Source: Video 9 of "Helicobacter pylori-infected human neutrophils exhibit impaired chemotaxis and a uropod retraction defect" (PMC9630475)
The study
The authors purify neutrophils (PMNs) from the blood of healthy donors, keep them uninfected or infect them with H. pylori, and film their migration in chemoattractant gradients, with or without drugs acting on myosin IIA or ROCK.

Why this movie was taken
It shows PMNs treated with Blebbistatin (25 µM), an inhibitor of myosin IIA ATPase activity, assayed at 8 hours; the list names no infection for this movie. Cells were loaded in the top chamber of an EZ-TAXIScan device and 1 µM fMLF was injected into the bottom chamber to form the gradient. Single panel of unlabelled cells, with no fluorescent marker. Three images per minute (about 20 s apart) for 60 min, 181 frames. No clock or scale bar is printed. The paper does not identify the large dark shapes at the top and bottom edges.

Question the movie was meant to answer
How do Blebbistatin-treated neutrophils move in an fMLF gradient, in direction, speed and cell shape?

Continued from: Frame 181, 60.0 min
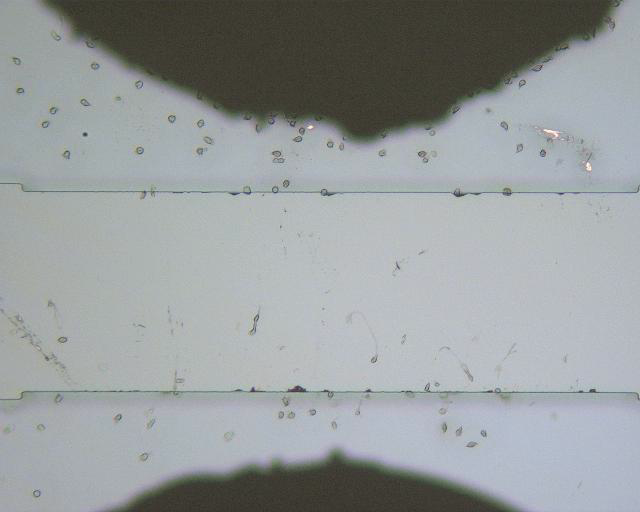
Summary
The neutrophils sense fMLF, push actin-driven fronts toward it, and normally use myosin IIA to bring the rear along. Under Blebbistatin, the first wave entered the terrace within about 2 min, mostly aligned with the gradient. By 10 min many rears lagged, stretching cells into beaded threads several body lengths long. By 18 min some tails were following, so retraction was delayed rather than abolished; adhesions probably peeled or snapped under stored tension. The first cell crossed at about 25.7 min and more followed after 29 min, while tethered cells lingered upstream. Some bodies slipped back while their tail ends held, once at 22–23 min and again around 38–41 min, when rears also released suddenly and arched cells appeared to have competing fronts. One thread lost its visible link to its body by 47.7 min, and its rear swelling gathered up and crawled on at 50–53 min. By 60 min most cells that entered had left the terrace, but several were still stretched. Few cells entered after the first wave and none clearly after about 30 min, although those in the chamber kept changing shape.

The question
The movie answers this partly, and the authors' separate untreated recording at 8 hours helps. Direction largely survives: most terrace cells head toward fMLF (2.3–18 min) and many cross (25.7–60 min), despite sideways turns, arches and occasional reversals. Speed falls and becomes very uneven: the middle of the treated population passes halfway at about 27 min, against about 9 min untreated, and the first crossing comes at about 25.7 rather than 10 min. Yet one compact treated cell covers about 40% of the terrace in under 4 min, while tethered cells stall or slip back. Shape is the clearest result: long, thin tails on most treated cells at 10.3 min, against only a few tailed cells untreated.

Poor rear retraction fits myosin IIA inhibition. Blebbistatin at 4 hours and the ROCK inhibitor Y-27632 at 8 hours give similar tails in the authors' other movies, which favours loss of contractility over a fault of this one sample. Mouse neutrophils lacking filamin-A, which have reduced RhoA activity and myosin light-chain phosphorylation, likewise polarize but retract their tails poorly (PMC3808352). Single recordings compared across device runs, with no scale bar or myosin readout, cannot give a firm effect size or prove the molecular cause.

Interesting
1. A rear piece can crawl toward fMLF after losing its visible link (47.7–52.7 min), and both pieces trace back to what looked like one compact cell at about 26 min. A cell may tear into two motile parts. I am moderately unsure, since overlapping cells or invisible threads remain possible; two other apparent splits (35.3 and 39.7 min) trace back to separate bodies that had met. Membrane and nuclear dyes at higher magnification would show continuity and which piece holds the nucleus.

2. Cell bodies shift back while tail ends stay anchored (22–23.3 and 38.3–39.3 min). In the later cases a lobe forms behind the body and takes over within about a minute. Stored tension may exceed front grip, or cell contents may flow into the rear lobe. The backward shift is clear; its cause is not. Nuclear and actin markers, traction-force imaging and laser cutting of tails could separate these.

3. Cells beyond the far edge are mostly compact, whereas many on the terrace are stretched (49.7, 60.0 min). Confinement or adhesion on the terrace may sustain the tails, although stretched cells may simply be slower to exit. I am fairly confident of the contrast, less of the reason. Tracking individual cells across the edge, with varied gap height and coating, would separate these explanations.

